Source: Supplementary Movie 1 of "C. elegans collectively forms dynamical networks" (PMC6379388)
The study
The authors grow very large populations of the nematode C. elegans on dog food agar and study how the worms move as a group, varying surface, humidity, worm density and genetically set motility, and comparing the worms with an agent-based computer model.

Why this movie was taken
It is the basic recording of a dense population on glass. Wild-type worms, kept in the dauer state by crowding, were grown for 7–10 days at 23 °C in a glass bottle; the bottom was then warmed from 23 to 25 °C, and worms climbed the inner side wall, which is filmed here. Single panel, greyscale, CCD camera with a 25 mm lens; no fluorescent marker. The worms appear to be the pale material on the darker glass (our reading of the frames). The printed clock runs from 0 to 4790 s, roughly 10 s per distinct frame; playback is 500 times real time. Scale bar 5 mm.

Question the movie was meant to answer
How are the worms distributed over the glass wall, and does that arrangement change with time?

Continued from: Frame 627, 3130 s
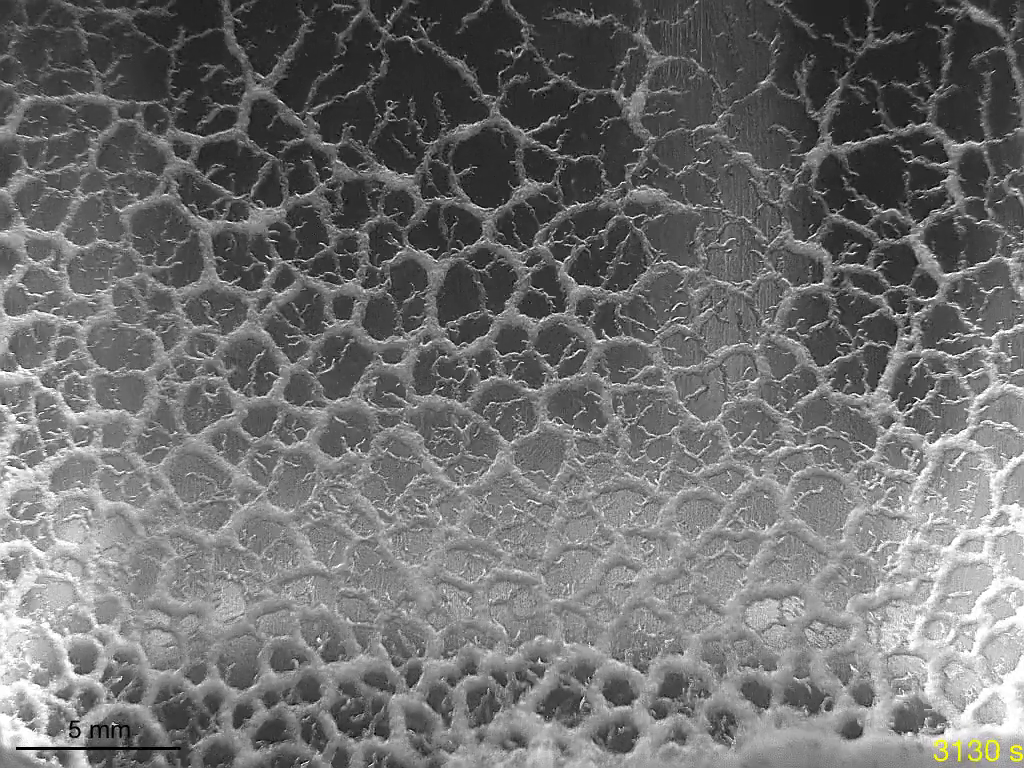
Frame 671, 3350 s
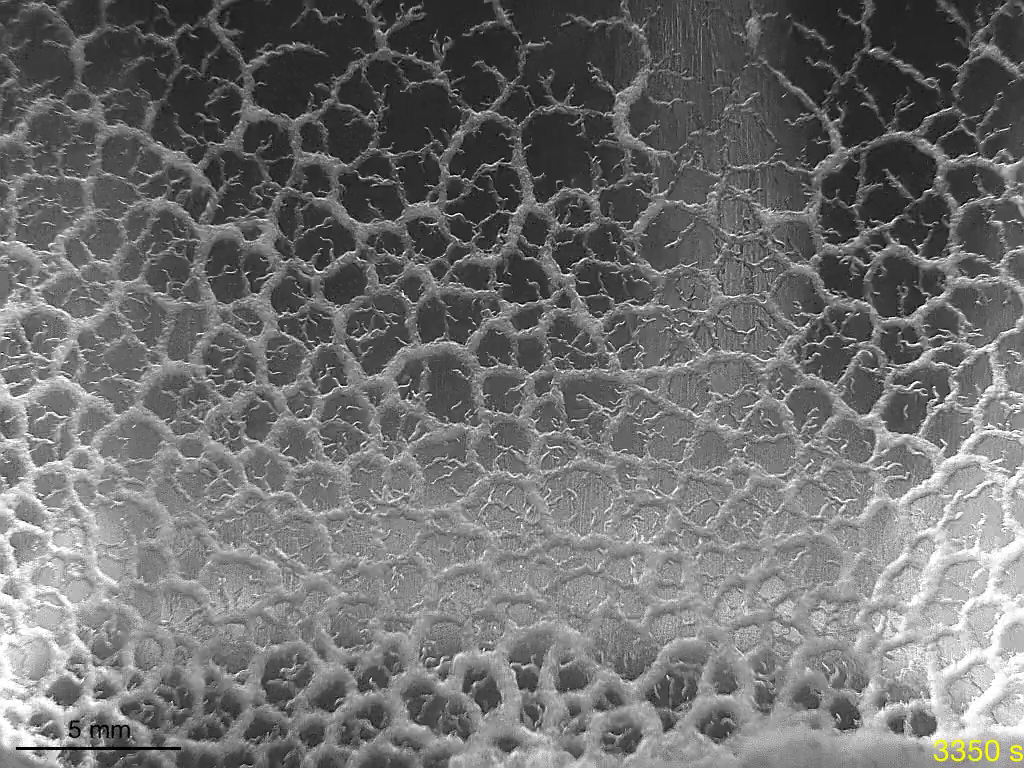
The dauers keep the mesh in dynamic steady state, but one compartment now shows how a space can outlast its walls. The rounded space right of the diagonal bundle, noted at 3130 s, can be followed to 3350 s, over 200 s. Threads repeatedly enter it, and by 3240 s a strand arches across its lower part, yet by 3350 s it is a taller, fringed opening in much the same place. Its walls shift and change thickness meanwhile, so worms probably join and leave without breaking the loop. The incoming threads evidently fail to recruit enough neighbours to build a lasting partition.

Lower down, worms have gathered into a thick arch spanning about 2.5 mm, clear from 3320 s. Near the floor, several loops are larger and taller than at 3130 s, probably through local merging or redrawing. Similar spaces elsewhere show no matching growth, so this is not general coarsening. The sparse, open-ended top persists.

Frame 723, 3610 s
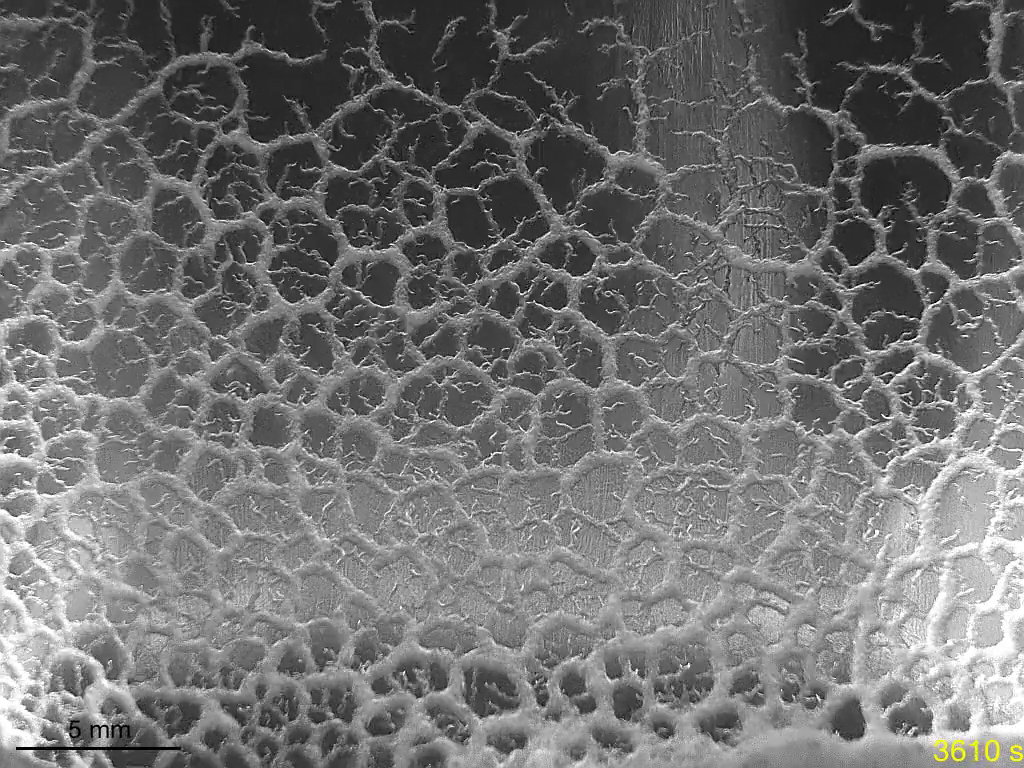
The dauers keep the mesh changing after an hour on the wall, and they now partition only part of the long-lived space right of the diagonal bundle. Its walls stretch it to nearly 4 mm tall by 3400 s, while threads link across its middle from about 3370–3390 s. By 3420–3440 s worm strands close off its lower part into small compartments, but the upper part keeps the same arched roof and is still open at 3560 s. The threads that earlier failed to recruit neighbours have probably now joined across the gap, yet the thick roof itself survives, so partition and wall loss are separate events.

Near the top, worms assemble a peaked crosswise bundle, roughly 12 mm long by 3610 s, that caps the closed mesh; above it strands still end freely. Worms reaching this sparse edge may align along it. Near the floor, the taller loops seen at 3350 s have given way to other, mostly smaller openings, confirming that their enlargement was temporary rather than coarsening.

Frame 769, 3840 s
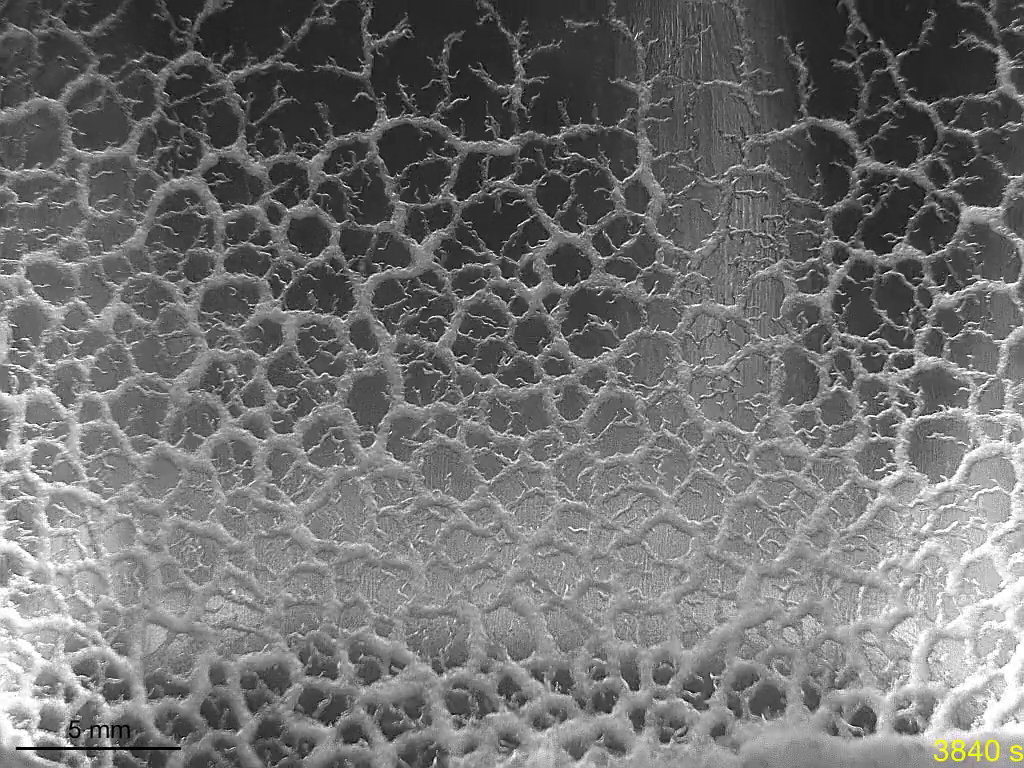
The dauers keep the network in dynamic steady state, but its upper edge proves more durable than the mesh it caps. The peaked crosswise bundle described at 3610 s can be followed to 3840 s; its crest flattens and drops by roughly 1 mm, while worms replace many of the compartments beneath it. The whole mesh creeps toward the floor at about 2 µm/s, so this crest sinks about twice as fast as its surroundings. Strands above still end freely. This supports worms collecting along the sparse edge: with few neighbours above to pull or recruit them away, capillary adhesion probably draws wanderers back into the bundle, though individual exchange is not resolved.

Thick bundles inside the mesh are less secure. A rising crosswise bundle builds up to about 6 mm long by 3720 s. Worms break it near its middle by 3740–3750 s; its lower half bends into the arch over a rounded space, and its upper half joins another loop. It is therefore divided and reused rather than dispersed. By 3800 s worms form a diagonal bundle nearby, and by 3840 s a thick, winding one runs downward from that area. Floor compartments rearrange within their band, and spaces of 1–3 mm persist.

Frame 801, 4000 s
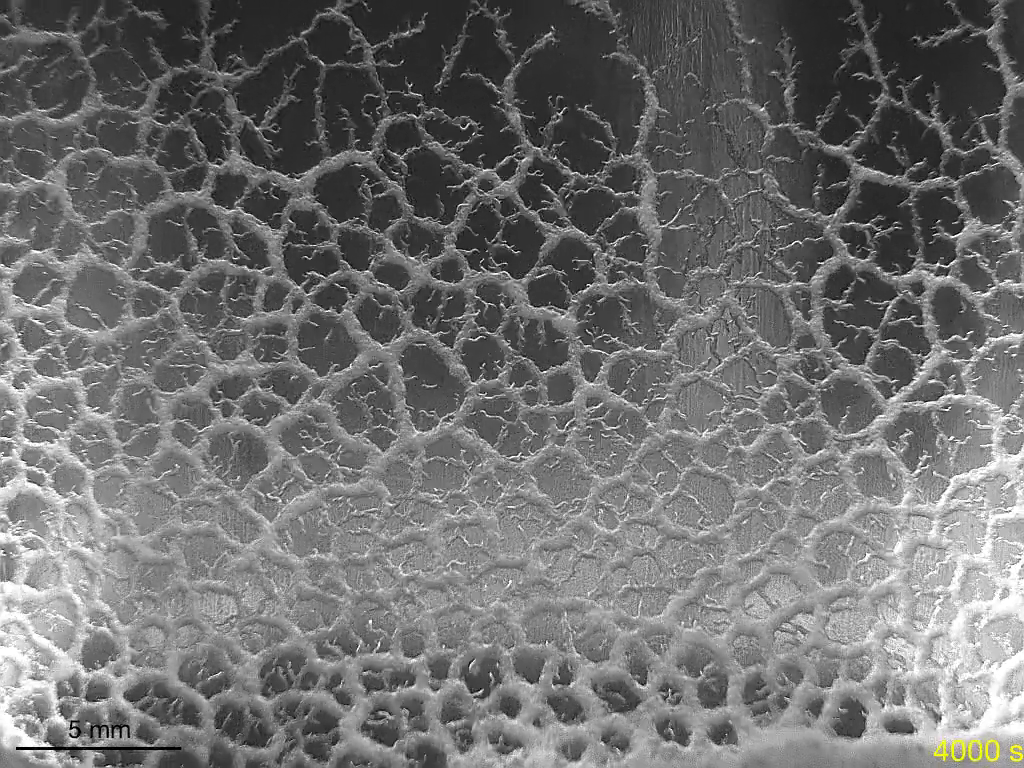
The dauers have now dismantled half of the capping bundle, while the other half endures. From about 3860 s worms thin its right half, and by 4000 s arches, loops and upright strands meet there instead. Its left half can be followed throughout as a crosswise bundle about 4 mm long, which sinks with the mesh and by 4000 s roofs a rounded compartment. The sparse edge thus offers partial protection at best. If worms keep pushing upward from the edge, they may draw it out into strands faster than adhesion gathers them back, as seems to have happened on the right.

Toward the right of the upper wall, worms keep a crosswise bundle about 3 mm long between two stacked compartments. It straightens by 3920 s and sinks by less than 1 mm by 4000 s. Strands partly partition the upper space, which is clearest near 3900 s, but the bundle persists, so a wall can survive changes on both sides.

Mid-wall, the thick winding bundle of 3840 s is gone, and a space about 2 mm wide has opened nearby. Floor compartments rearrange within their band, and the mesh scale persists.

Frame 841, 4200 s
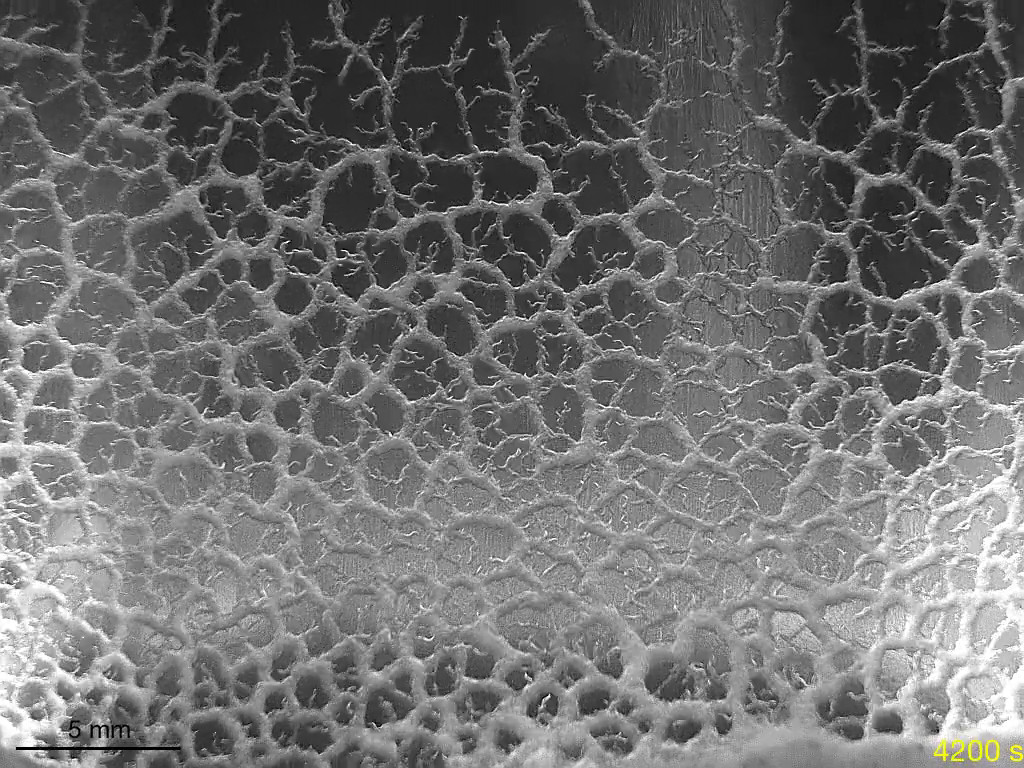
The dauers complete a closed upper edge on the mesh, partly from the old one. The rounded space left of centre on the upper wall, roofed by the surviving half of the earlier cap, can be followed from 4000 to 4200 s, keeping a width of about 2 mm. To its right, worms link across the open top of a neighbouring space by 4160–4170 s. Together these loops form a cap about 6 mm long by 4200 s, with strands still ending freely above. The edge therefore seems to recur because worms add bridges between upright strands to a wall that has lasted, and capillary contact probably helps hold them.

Below, worms align shorter segments into a crosswise arch roughly 10 mm long, clearest at 4140–4160 s, but by 4200 s it is broken up among smaller loops. Long bundles probably arise as chance connections between compartment walls. The uppermost 2 mm of the wall now carries about a third less worm cover than in the first half hour, while the middle of the wall has lost none. Floor loops rearrange within their band, with no visible slowing after 70 minutes.

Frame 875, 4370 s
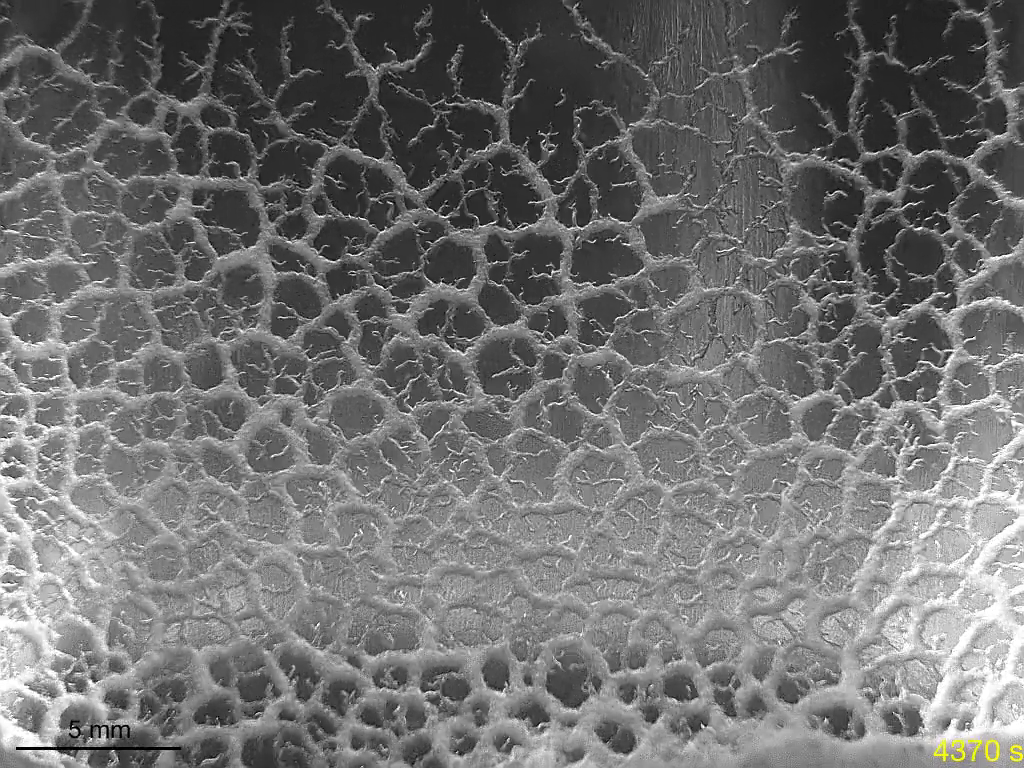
The dauers keep the mesh in dynamic steady state, and the rounded compartment left of centre on the upper wall now shows how walls can persist around a changing interior. It remains recognisable from 4200 to 4370 s. Threads crowd in by 4280 s, then the interior partly clears by 4320 s before threads return, so this invasion was at least partly reversible.

The cap beside it is less secure. As worms redraw the walls to its right, its middle is replaced by a V-shaped junction, leaving two arched compartments side by side by 4320 s. Capillary pull at the meeting bundles could draw the junction down, though worms rerouting along neighbouring walls could do the same.

Near the floor toward the right, loops give way from about 4280 s to long, slanting bundles, one roughly 6 mm long by 4370 s. Worms may be aligning along a route up or down the wall, but their direction of travel is unresolved. Elsewhere the mesh scale holds.

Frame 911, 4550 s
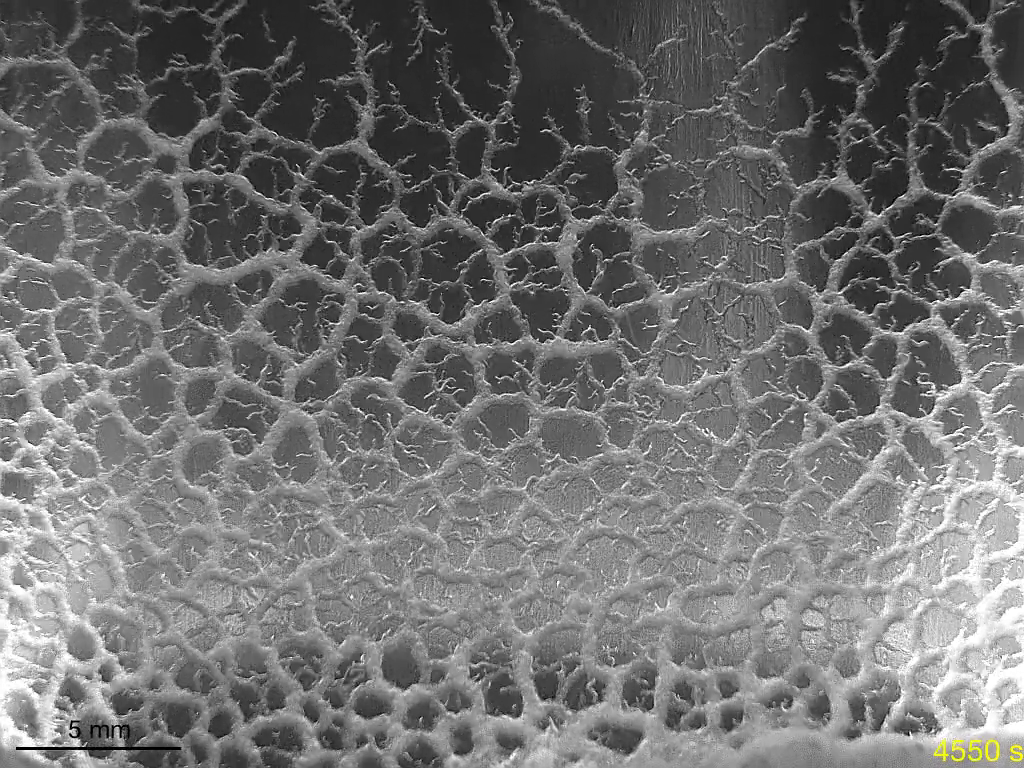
The dauers keep the mesh in dynamic steady state while a few loops outlast many rounds of change around them. The compartment left of centre on the upper wall is still recognisable at 4550 s, at least 550 s after I first followed it, although worms have thinned parts of its walls and crowded threads inside. The neighbouring arch, by contrast, opens at its top by 4490 s.

Below and to the left, worms thicken the wall around another space by 4430 s, and it then widens from about 2.5 mm to nearly 4 mm by 4550 s. Threads multiply inside from about 4520 s. They reach only about 1 mm, perhaps a worm or two held at the wall by capillary adhesion, so wide gaps may be harder to bridge; the next minutes will test this.

Near the floor toward the right, the slanting bundles give way to loops by about 4430 s, so the route I suggested was short-lived at best. Elsewhere the usual spacing and gradient persist.

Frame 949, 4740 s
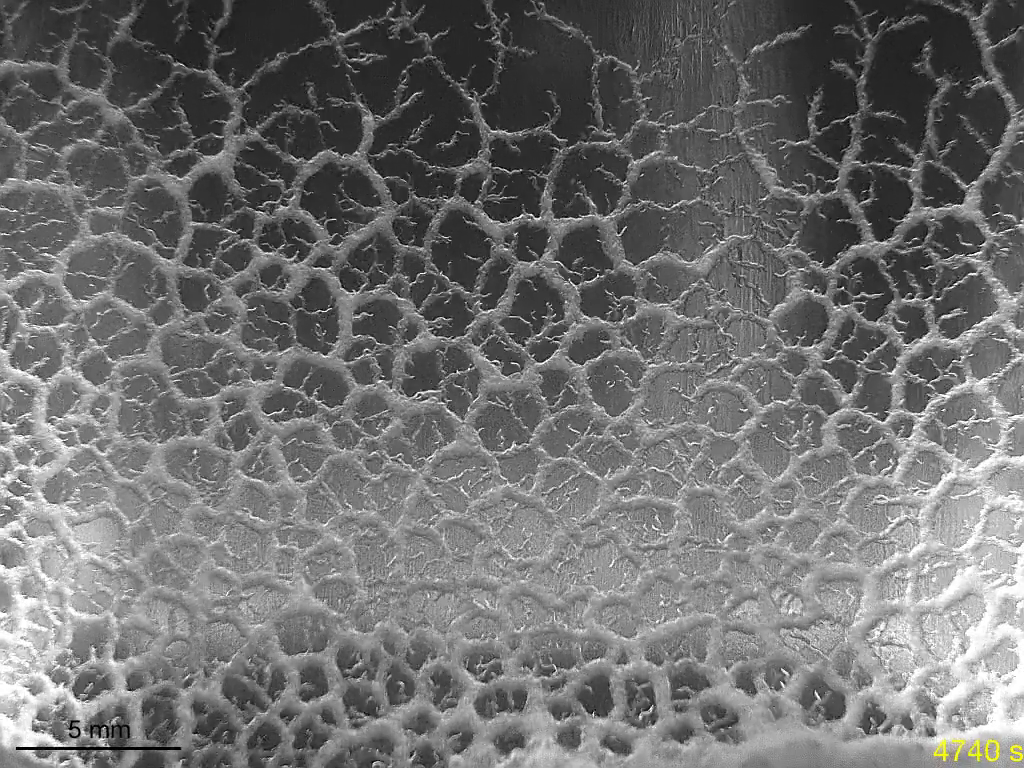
The dauers shrink the wide space from one side rather than filling it at once. By 4570–4580 s worms build a wall across its right third, where small compartments then form, leaving a space about 2.5 mm wide on the left. That remainder keeps its left wall and its thick base to at least 4630 s, while threads come and go inside, and by 4640 s they crowd it. Breadth alone therefore did not protect the space, but its far walls outlasted the partition. Threads about a worm long probably recruit neighbours and meet others from the opposite side, and they may do so most easily beside a thick wall.

Just to the right, worms do the reverse. A space about 1 mm wide at 4640 s becomes rounder and nearly clear by 4710 s, and is roughly 2 mm wide at 4740 s. Its walls probably drew apart as worms inside rejoined them, helped by capillary tension.

The long-lived upper compartment cannot be followed securely past about 4620 s, though a similar one, about 2.3 mm wide, occupies its site at 4740 s. Splitting and opening thus run side by side, which could keep spacing steady without fixing any wall, still with no visible slowing after 79 minutes.

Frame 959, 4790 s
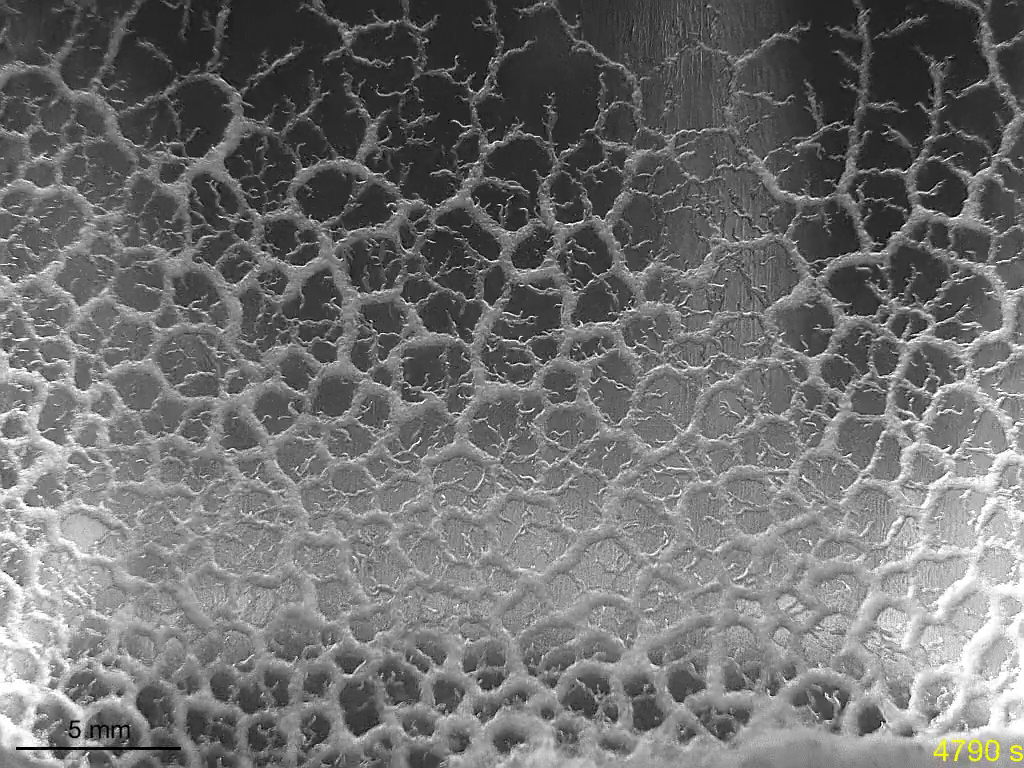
The dauers end the recording still rebuilding the mesh, and neighbouring compartments meet different fates within 50 s. Left of centre on the upper wall, the space on the long-lived compartment's site keeps its thick arch and a width near 2.3 mm, but becomes shorter as threads come and go inside. Just to its right, a taller compartment is nearly clear at 4750 s. Threads multiply from its walls by 4780 s, and by 4790 s fine strands split it up. Between these levels, an upright thick bundle persists while spaces on both sides are reshaped. Farther left, worms arch over a space about 2.2 mm wide, closing another loop at the sparse edge.

Over 80 minutes the crowd never spreads evenly or fills the wall, and turnover does not slow. From mid-wall to floor the mesh scale holds while most walls are replaced. The top does change: worm cover in its uppermost 2 mm falls by about a third, mainly after 40 minutes, and compartments there grow larger. Meanwhile the mesh creeps steadily floorward at 1.5–2 µm/s, so the top probably loses worms faster than climbers replace them. Crawling that opens and bridges spaces, balanced by capillary gathering, remains the likely basis; worm exchange with the floor remains unresolved.

